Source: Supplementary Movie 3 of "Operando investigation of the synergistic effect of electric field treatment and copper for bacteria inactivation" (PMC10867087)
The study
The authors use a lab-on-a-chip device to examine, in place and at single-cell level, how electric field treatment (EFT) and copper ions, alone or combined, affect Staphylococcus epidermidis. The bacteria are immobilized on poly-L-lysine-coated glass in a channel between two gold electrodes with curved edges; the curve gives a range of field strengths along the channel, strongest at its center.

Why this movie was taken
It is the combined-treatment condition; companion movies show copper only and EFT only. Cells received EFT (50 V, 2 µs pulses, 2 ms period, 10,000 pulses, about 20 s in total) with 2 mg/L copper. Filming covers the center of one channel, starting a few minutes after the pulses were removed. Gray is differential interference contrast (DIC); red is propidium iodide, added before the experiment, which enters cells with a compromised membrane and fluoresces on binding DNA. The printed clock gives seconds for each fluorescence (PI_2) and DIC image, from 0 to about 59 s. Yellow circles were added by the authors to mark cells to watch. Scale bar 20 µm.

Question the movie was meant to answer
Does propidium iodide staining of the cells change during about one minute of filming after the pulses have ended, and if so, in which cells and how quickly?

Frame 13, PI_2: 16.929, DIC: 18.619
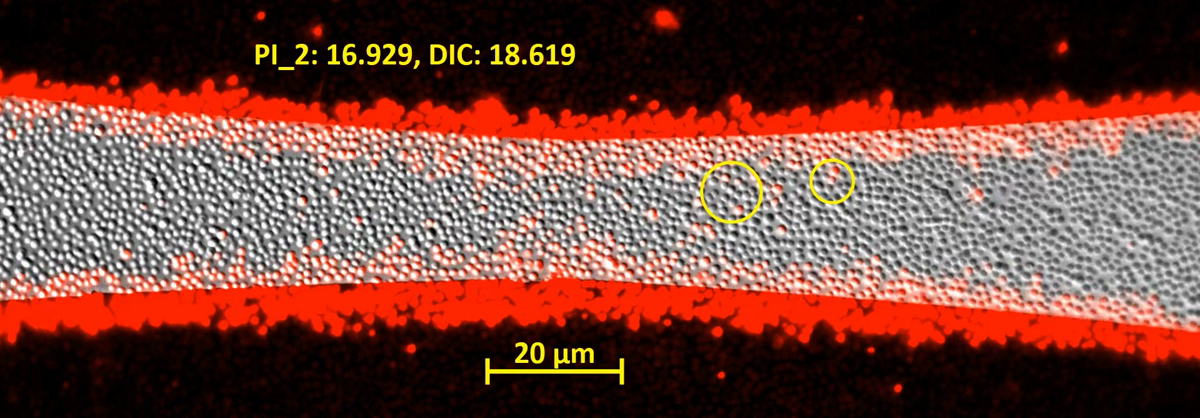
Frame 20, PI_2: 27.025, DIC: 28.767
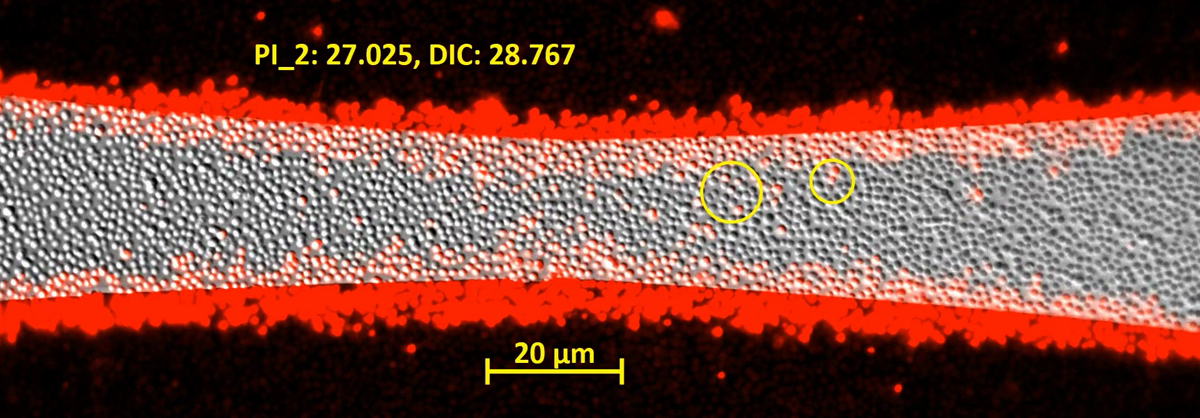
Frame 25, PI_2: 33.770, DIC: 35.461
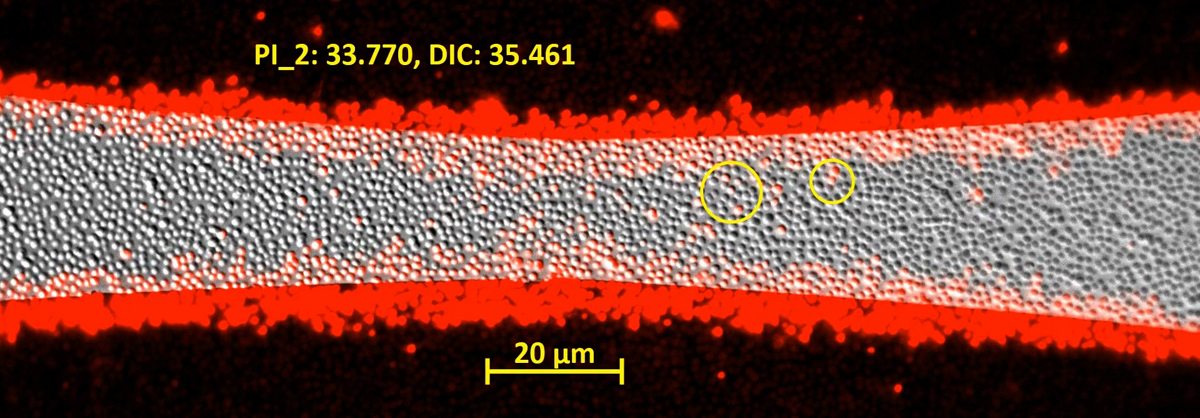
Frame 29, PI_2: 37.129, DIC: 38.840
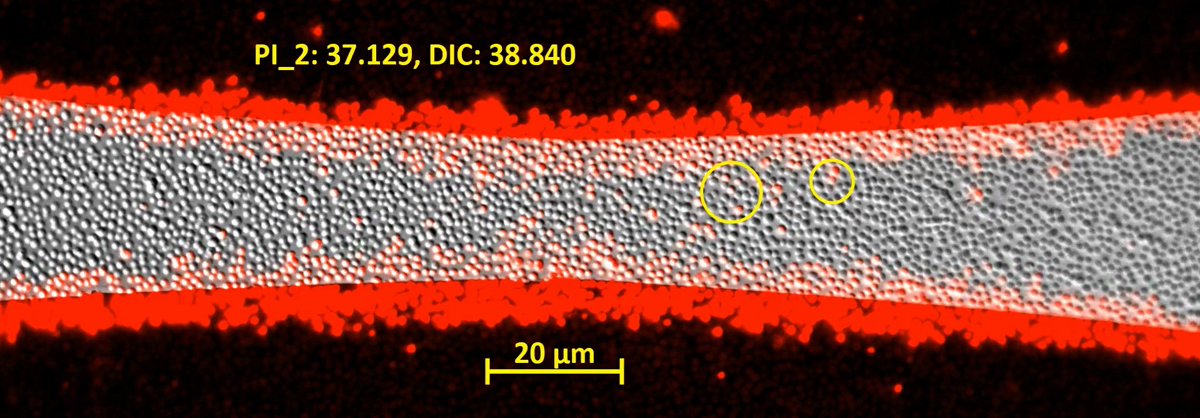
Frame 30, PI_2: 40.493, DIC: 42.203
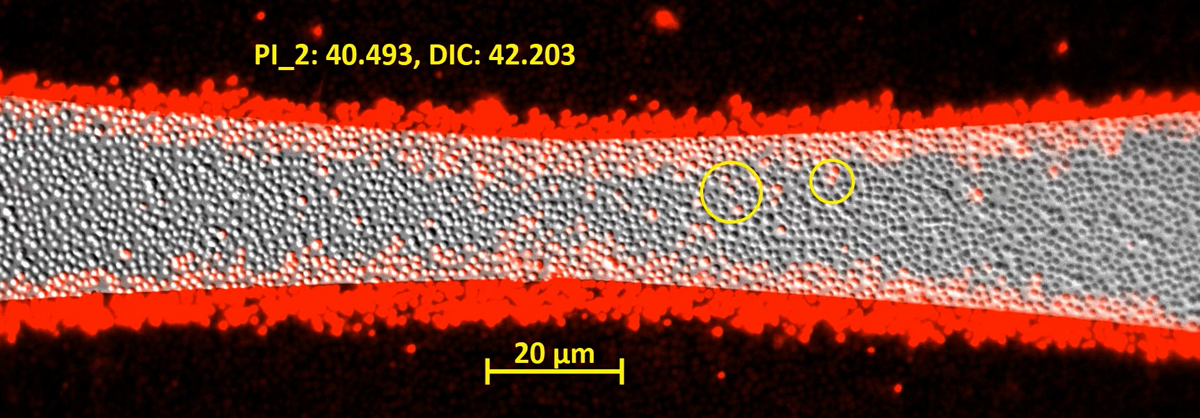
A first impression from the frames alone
Late uptake seems to concentrate at the margins of the already stained zone, not randomly among unstained cells. Seen: the late gains recorded in the notes lie next to stained cells or at the limits of the stained zone. They are the border cell on the flank of the waist, a possible border cell toward a wider end, the larger-circle cell just inward of two stained ones, the faint smaller-circle cell beside a strongly stained one, and rim cells on the gold. No clear new failure was noted deep in the large unstained interior. Inference: if pulse dose falls across these margins, cells there got a near-threshold dose, and time to visible permeability may lengthen near threshold. Uniform copper injury alone would scatter failures through the roughly 1,200 unstained cells. Local spread from leaky neighbours is another option, although enclosed unstained pockets that persist argue against a strong version. There are only a handful of events, and attention was drawn to the circles, so this is a hypothesis.

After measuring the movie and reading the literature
Three late-staining bacteria lie beside stained ones
All three bacteria that clearly began to take up dye during a minute of filming, minutes after the electric pulses, lay within 2 µm of already stained cells, in a zone where field dose probably decides which cells fail, but the data do not show that weaker dose makes them fail later.

Do bacteria that become permeable minutes after pulsing fail at random, or beside cells already stained? A search blind to the authors' circles found three clean new cells among 1,091 unstained ones. All three lie within 2.0 µm of a stained cell; the median distance is 1.34 µm against 3.38 µm (p=0.004). No clean new cell appeared in the broad interior of the wide ends. The observation stands, with corrections. One of the three is 7.8 µm from the electrode, among scattered stained cells, not at the band border. The smaller-circle cells already carried signal. Gains on gold are real, but unstained cells there are invisible.

The idea that near-threshold dose lengthens the delay fares less well. Movie 2 shows the same cells during and just after pulsing. There, 609 cells stain inward from the electrode edges, and a simple edge-enhanced field estimate predicts which cells stain (AUC 0.965) and their overall order (rho -0.86); gap width alone does poorly (0.68; -0.04). But most of that order arises while pulses are still arriving, when later may only mean more pulses. Among the 49 cells staining clearly after the pulses, onset is not significantly related to field (rho -0.20, p=0.16) and only weakly to depth (0.29, p=0.04). Two of the three Movie 3 cells sat at higher estimated field than most cells that had stained earlier after the pulses. So field dose probably decides who fails, which explains the position of late cells; what decides when is untested.

Spread from neighbours is also unproved. Late cells have more stained neighbours than never-stained cells of equal estimated field (0.81 vs 0.53, p=0.008), but the excess disappears in cells with almost no starting red (0.37 vs 0.38, p=0.58), so halo or earlier partial staining may create it.

Copper's share cannot be assigned. Copper only gave one clean event in a minute and no bands; cells staining between the movies are only modestly field-biased (AUC 0.73). No copper-free wide-field control exists: Movie 2's caption states copper, and Movie 6, labelled as after the pulses, carries Movie 2's field and clock.

The paper reports thresholds along the channel and weakened cells failing later, but I found no cross-channel bands or neighbour distances. Dye maps of field and delayed bacterial uptake are known. What is left is a modest new case in one channel, with three late cells.

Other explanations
1. Local spread from leaky neighbours, or sister cells sharing susceptibility. For: matched for field (6%) and position, 36 post-pulse cells have 0.81 stained neighbours within 1.8 µm vs 0.53 (p=0.008), 28 gap cells 0.71 vs 0.46 (p=0.037) (the wider late set gave 0.87 vs 0.53, p=0.0016). Against: when only cells with almost no starting red are kept, it goes: 0.37 vs 0.38, p=0.58 (n=19) and 0.55 vs 0.37, p=0.14 (n=20); in a 1.3-2.5 µm ring p=0.12 and 0.17. Halo or partial earlier staining can produce the excess, though the strict set is small and itself selects against close neighbours. About 1,000 cells stay unstained. Likelihood as main cause 0.1.
2. Uniform copper injury. For: copper is present; gap cells lie deeper (median 9.3 µm). Against as sole cause: 3 of 3 cells near stained ones (p=0.004) and gap cells still field-biased (AUC 0.73). Copper only gave 1 clean event per minute among about 1,900 cells, vs 3 in 1,091 here: too few to separate rates. 0.15.
3. Electrode chemistry diffusing inward: bands are similar at both electrodes and the authors say they stayed below their oxidant threshold, which argue against it but do not exclude it. 0.1.
4. Artefact (drift, circle-led attention): drift 0.15 px or less, detection blind to circles. Very unlikely.

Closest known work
PMC10867087 (source, opened) is nearest: same cells, field thresholds and slower post-pulse staining, along the channel axis only. Left as new: the cross-channel position of stained and late cells.
PMC2779789 (opened, passages): dye uptake in a mammalian monolayer maps the field, strongest at electrode edges. Same principle; different cells, no timing in the passages read.
PMC12388641 (opened, passages): E. coli PI-positive fraction rises from 35.9% to 56.4% over 90 min after moderate pulses without copper. Same delayed uptake; bulk, no position.
PMC4759816 (abstract only): bacterial dye uptake in a converging channel to find critical field.
PMC5591300 (abstract only): delayed sensitisation of electroporated mammalian cells.
PMC11339917 (abstract only): electroporation vs oxidation in the locally enhanced field method.

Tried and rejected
Orderly front as the reason for the Movie 3 timing: not supported. Neighbour effect: not robust. Gap width alone as predictor: rejected (AUC 0.68). Drift, repeated frames, circle bias: rejected. Matched-neighbour test on Movie 3 itself: not possible (1 matchable cell). Low-threshold events: too mixed to use. Rim enrichment on gold: untestable. Two scripts failed part-way and were replaced. Movie 5 could not be located in a wide field (best 0.44).

